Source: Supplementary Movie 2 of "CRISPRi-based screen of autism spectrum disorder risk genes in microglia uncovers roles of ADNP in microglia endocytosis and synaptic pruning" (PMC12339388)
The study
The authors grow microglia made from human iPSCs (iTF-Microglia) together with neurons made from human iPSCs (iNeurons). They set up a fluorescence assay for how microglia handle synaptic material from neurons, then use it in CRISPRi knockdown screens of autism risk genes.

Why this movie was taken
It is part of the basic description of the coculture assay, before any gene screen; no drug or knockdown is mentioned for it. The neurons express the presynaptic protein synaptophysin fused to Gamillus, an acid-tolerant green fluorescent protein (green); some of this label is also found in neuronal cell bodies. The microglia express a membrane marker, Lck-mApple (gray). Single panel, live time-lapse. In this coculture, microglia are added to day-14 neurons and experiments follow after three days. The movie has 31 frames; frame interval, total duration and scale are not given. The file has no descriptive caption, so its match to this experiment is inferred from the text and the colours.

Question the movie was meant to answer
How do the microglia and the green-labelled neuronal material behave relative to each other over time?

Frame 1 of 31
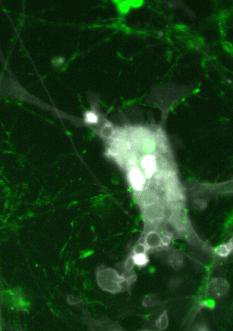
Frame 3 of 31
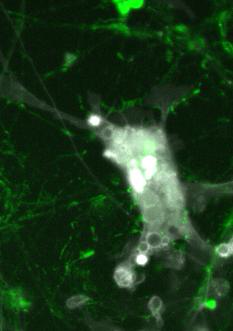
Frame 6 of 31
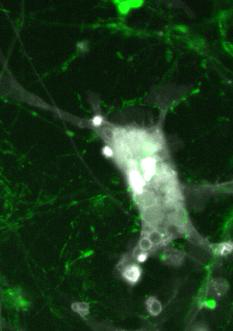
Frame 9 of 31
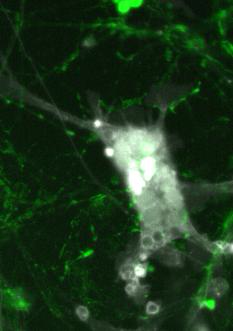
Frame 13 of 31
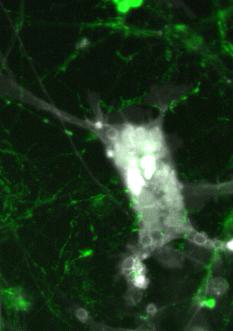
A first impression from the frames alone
A small Lck-mApple-positive body rides the end of a Gamillus-labelled neurite and moves back and forth with it. Seen in frames: a small pale body carrying the microglial membrane signal sits at the end of a labelled neurite segment. It travels several of its own diameters away from its start over frames 1-11, backs up by about 13-14, advances again around 16-17, retreats by 20-21 and keeps making smaller swings. The neurite segment appears to follow it, and no Lck-mApple process visibly links it to the main microglia. Established: Lck-mApple is expressed by the microglia, not the neurons, and neurite tips normally advance and retract. Inference: it could be a microglial membrane fragment or vesicle stuck to a growth cone, an out-of-plane microglial filopodium tugging the neurite end, or a growth cone that looks pale through bleed-through or autofluorescence. Membrane transfer onto a motile neurite tip would be a mode of contact not covered by the notes.

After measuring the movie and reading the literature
Pale speck drifts past a stationary nerve fibre
In one movie, one roughly 3-micrometre speck showing the microglial membrane colour plus some green moves about 14 micrometres past a nerve-fibre segment that stays still, then wanders to and fro, with no visible link to a microglial cell; whether it is really detached, and what moves it, is untested.

What cannot be tested comes first: this is one body in one movie, in one focal plane, without a neuron-only control. Whether it is detached, microglial, or on a neurite stays open.

What is seen is a pale body that leaves its place in frame 3, is 41 pixels away by frame 11, returns part of the way by frame 14, goes out again by frame 16, is back by frame 20, and then makes smaller swings. Drift is about a pixel or less and a static punctum barely moves. Matching the movie to Fig. 2D gives a body about 3 micrometres across, a net move of about 14 micrometres, and a mean speed of 3.4 micrometres per minute.

The first reader thought it rode the end of a moving neurite. It does not. The green segment stays within 0.2 pixels in one axis and 1.7 in the other, and the body leaves it, with a clear gap in several frames. Nor is the path locked to that segment: it differs by 16 degrees over the whole movie and 23 degrees after frame 12. The first run is directed, 9 of 10 steps the same way; the later swings show no persistence, 8 of 18 step pairs alike. They may be active, or may be loose wobbling.

The body is in the authors' separate microglial channel. It also shows green above its surroundings in 31 of 31 frames, with an integrated ratio of 0.6-0.75 against 0.07 for microglial rings and 12.6 for a green-only punctum. Compression and one ambiguous punctum (1.6) limit this. Injected test lines show that a straight tether of 6 grey levels would have been found, but one of 3 might not.

The best reading, at about 45%, is a detached microglial fragment or very large vesicle with some green material. A process tip with an unseen stalk, and autofluorescent neuronal or dead-cell debris, are each about a quarter. Large glial vesicles moving to and fro on neurites are known at overlapping speeds, and motion of large microglial vesicles on axons is stated in print; this body is larger.

The passages and figures examined in the source paper do not report it; Fig. 2D crops it out after the first panel. It was not repeated: the one comparable body in movie 3 stays in place. Z-stacks, a neuron-only two-channel movie and a neuronal membrane marker would decide.

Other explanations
(1) Tip of a microglial process with a very faint or out-of-plane stalk: about 27%. For: wandering motion and the off-axis path suit a probing tip; protrusion speeds of 1.8-1.9 um/min in slices are of the same order; faint tethers are not excluded. Against: compact, constant brightness, no straight line of 6 grey levels or more to any of 10 anchors.
(2) Neuronal or dead-cell debris, or a large neuronal endosome/lysosome with red autofluorescence: about 23%. For: mixed colour; irregular late motion fits loosely held debris; some green bodies in movie 3 gain gray with time, so gray is not a perfect microglial marker. Against: gray is present from frame 1, steady, and far above the bleed-through of green-only objects.
(3) Growth cone on a moving neurite end (the first reader's picture): about 3%. The segment stays and the body leaves it.
(4) Drift, focus or compression artefact: about 2%. Static controls do not move; the spot is in the published separate channel.

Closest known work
Nearest opened: PMC8275823 (D'Arrigo 2021, passages): large astrocyte EVs placed by optical tweezers move on neurites, stop-and-go and back and forth, mean 0.126 um/s, bidirectional in 35%. Same: glial body, to-and-fro motion, overlapping speed. Differs: astrocyte EVs from rodent cells, mostly sub-micrometre, placed by hand, shown to follow neurites.
PMC10243901 (passages) and PMC11710774 (abstract): state that large microglial EVs carrying amyloid-beta move at the axon surface, citing Gabrielli 2022 (Brain), not read. Differs: purified EVs.
PMC9818402 (review passages): annexin-V limits motion of microglial large EVs.
PMC5964317 (passages): microglial protrusion speeds and presynaptic nibbling; bears on rival 1.
PMC12727216 (abstract): nanotubes between iPSC neurons and microglia; none seen here.
Seen in search only: PMC12887596, PMC7617726 (migrasomes).
Left as new, if the reading holds: one larger, green-containing example in an unmanipulated human iPSC coculture.

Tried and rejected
Neurite end following the body: rejected. Drift or repeated frames: rejected. Bleed-through alone: rejected by colour ratio with controls, with the ambiguous small objects noted. Straight visible tether: rejected down to about 6 grey levels by injection, not below about 3. My own first wording, 'shuttles along the neurite', was cut back: the along/across test was circular, and the independent axis shows a 16-23 degree mismatch and no late directedness. Second travelling body: none found in movie 3 at 7 sampled frames.

